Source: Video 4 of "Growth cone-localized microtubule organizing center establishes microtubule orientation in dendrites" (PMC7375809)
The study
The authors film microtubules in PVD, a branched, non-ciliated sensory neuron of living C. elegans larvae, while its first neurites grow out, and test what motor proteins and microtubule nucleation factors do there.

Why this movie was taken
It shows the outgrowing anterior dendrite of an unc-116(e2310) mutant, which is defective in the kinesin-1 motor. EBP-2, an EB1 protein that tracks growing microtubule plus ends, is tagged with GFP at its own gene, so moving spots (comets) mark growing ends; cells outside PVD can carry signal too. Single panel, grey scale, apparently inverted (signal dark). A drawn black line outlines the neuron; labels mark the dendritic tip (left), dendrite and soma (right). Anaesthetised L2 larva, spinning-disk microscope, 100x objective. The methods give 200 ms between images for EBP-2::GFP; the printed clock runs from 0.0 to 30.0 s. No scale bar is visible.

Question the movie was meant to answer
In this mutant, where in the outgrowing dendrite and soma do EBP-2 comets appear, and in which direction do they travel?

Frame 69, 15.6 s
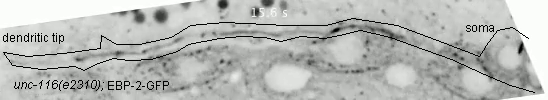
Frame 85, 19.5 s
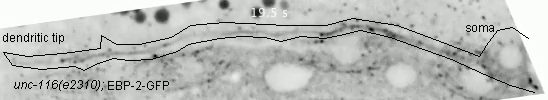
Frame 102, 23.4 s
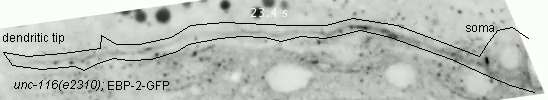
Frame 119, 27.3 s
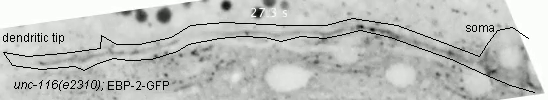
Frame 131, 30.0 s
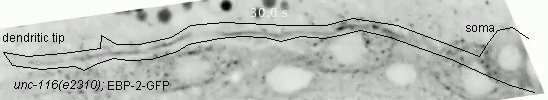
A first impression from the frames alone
A soma-directed spot separates from behind a tipward comet as that comet blurs and recovers. Seen: the tipward comet sharpens at about 23.4 s, blurs into a streak at 24.0 s and regains a head at 24.6-25.5 s. In the same interval a faint elongated spot appears behind it and runs toward the soma at similar speed until about 28.5 s. Traced back, the two paths come near each other at roughly 23-24 s. Inference: this could be an opposed microtubule born in the shaft by local nucleation, severing or rescue, rather than a pre-existing minus-end-out microtubule. That would be a miniature, misplaced version of the two-way growth reported near the wild-type tip. Label shifting on a bundle is the main alternative.

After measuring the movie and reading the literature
A backward-growing microtubule appears behind a forward-growing one
In one kinesin-1 mutant worm neuron, one microtubule end starts growing back toward the cell body about 2 micrometres behind an outward-growing end; the track is real and already plotted in the paper, but a shared origin for the two is not visible.

What cannot be tested comes first: this is one event in one animal, seen with a plus-end marker in one focal plane. No nucleation factor or microtubule lattice was imaged, so why the spot appears is untested.

In wild-type outgrowing PVD dendrites nearly all shaft microtubules grow toward the soma from an organizing centre near the tip. In unc-116 mutants that centre is usually stuck in the soma and most ends grow tipward. The first reader saw an opposed spot appear behind a tipward comet and asked whether both arose together in the shaft.

The spot is real. With 30 repeated frames removed and the outline masked, a compact head runs soma-ward from 24.3 to 28.5 s at 4.4 px/s, the same speed as the tipward comet. It is not label shifting on a fixed streak. Fig. 4A is a longer kymograph of this same recording and contains the same line from the same start.

The separation is not seen. At first appearance the tipward comet is already 20 px, about 2 um, away and had passed the site 4 s before. Lines drawn backward meet near 22 s, not 23-24 s. Along that line a two-sided filter finds nothing (-0.2, within control range), while synthetic heads of amplitude 15 would be found. Against my reading, a filter using only the soma-side flank is positive there, probably from the tipward comet's tail, so a faint trace could hide. Random starts give such a crossing in 26% of trials. The blur and recovery recurs earlier in the same comet.

The spot brightens fivefold over 1.2 s while barely moving. I read this as a minority minus-end-out microtubule starting or resuming growth, about 60%; rising into focus is about 27%, and Fig. 4A cannot exclude it because it shows the same plane. A birth linked to the tipward comet itself is about 8%.

Three soma-directed traces occur in the dendrite of Video 5, one animal of the same mutant; Video 3, short and GIP-1 depleted, shows none clearly. A visibly traced common origin was found in 0 of 3 other movies, by eye.

The paper plots this track in Fig. 4A without comment, counts its class as 21.4% and finds RAB-11.1 in mid-dendrite in about a tenth of mutants. PMC9714909 scores growth starting throughout the dendrite in other PVD mutants. What is left as new is one birth position, too little to claim a new source.

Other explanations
1. Pre-existing soma-directed comet rising into focus or above detection, about 27%. For: single plane, flickering amplitudes, positive one-sided filter in the gap, back-line crosses the tipward path. Against: no neighbouring sharpening at 24.3 s; same start in Fig. 4A, although that figure comes from the same focal plane and so cannot exclude this.
2. Birth linked to the tipward comet itself (collision, branching or severing at its end), about 8%. For: lines cross; similar lateral position. Against: 20 px and 4 s between comet passage and first appearance; no head in the gap at amplitude 15 or more; 26% chance rate. Nucleation or severing on lattice left behind it is not excluded.
3. Label shifting along a static streak, about 3%. Against: head translates 18 px with residual SD 1.1 px and continues in Fig. 4A.
4. Spot outside PVD, about 2%. Neighbouring spots lie about 5 px lower and stay put.
5. Drift or repeated frames: excluded at this size.

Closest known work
Nearest: PMC7375809 (source, opened): same recording, same track in Fig. 4A, same class counted; left over is only the birth position of this one track. PMC9714909 (opened, passages): PVD in ptrn-1 and noca-2 mutants, EBP-2 origin scored as distal, mixed throughout the dendrite, or cell body; different genes, same idea of growth starting inside the shaft. PMC3591006 (opened, passages): unc-116(e2310) DA9 and PHC dendrites become mostly plus-end-out by EBP-2; no birth-site analysis in the passages read. Abstracts only: PMC4947180 (augmin-dependent nucleation in neurons), PMC11128279 and PMC11128282 (augmin and gamma-TuRC in fly dendrites).

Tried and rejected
Shared origin by back-extrapolation: crossing is nearly built in for a start soma-side of a tipward comet, 26% chance within 2.3 s. Filling the gap: nothing at amplitude 15 or above in the two-sided filter, though the one-sided filter is confounded. Whole-field defocus: no dip. A slow V-like trace at s=177-181, 1.5-8 s was not shown to lie inside PVD and is not counted. The first kymograph was contaminated by the drawn outline and was rebuilt; the first drift test was biased by the outline and was replaced by a check. Frames after 28.5 s were not fitted.

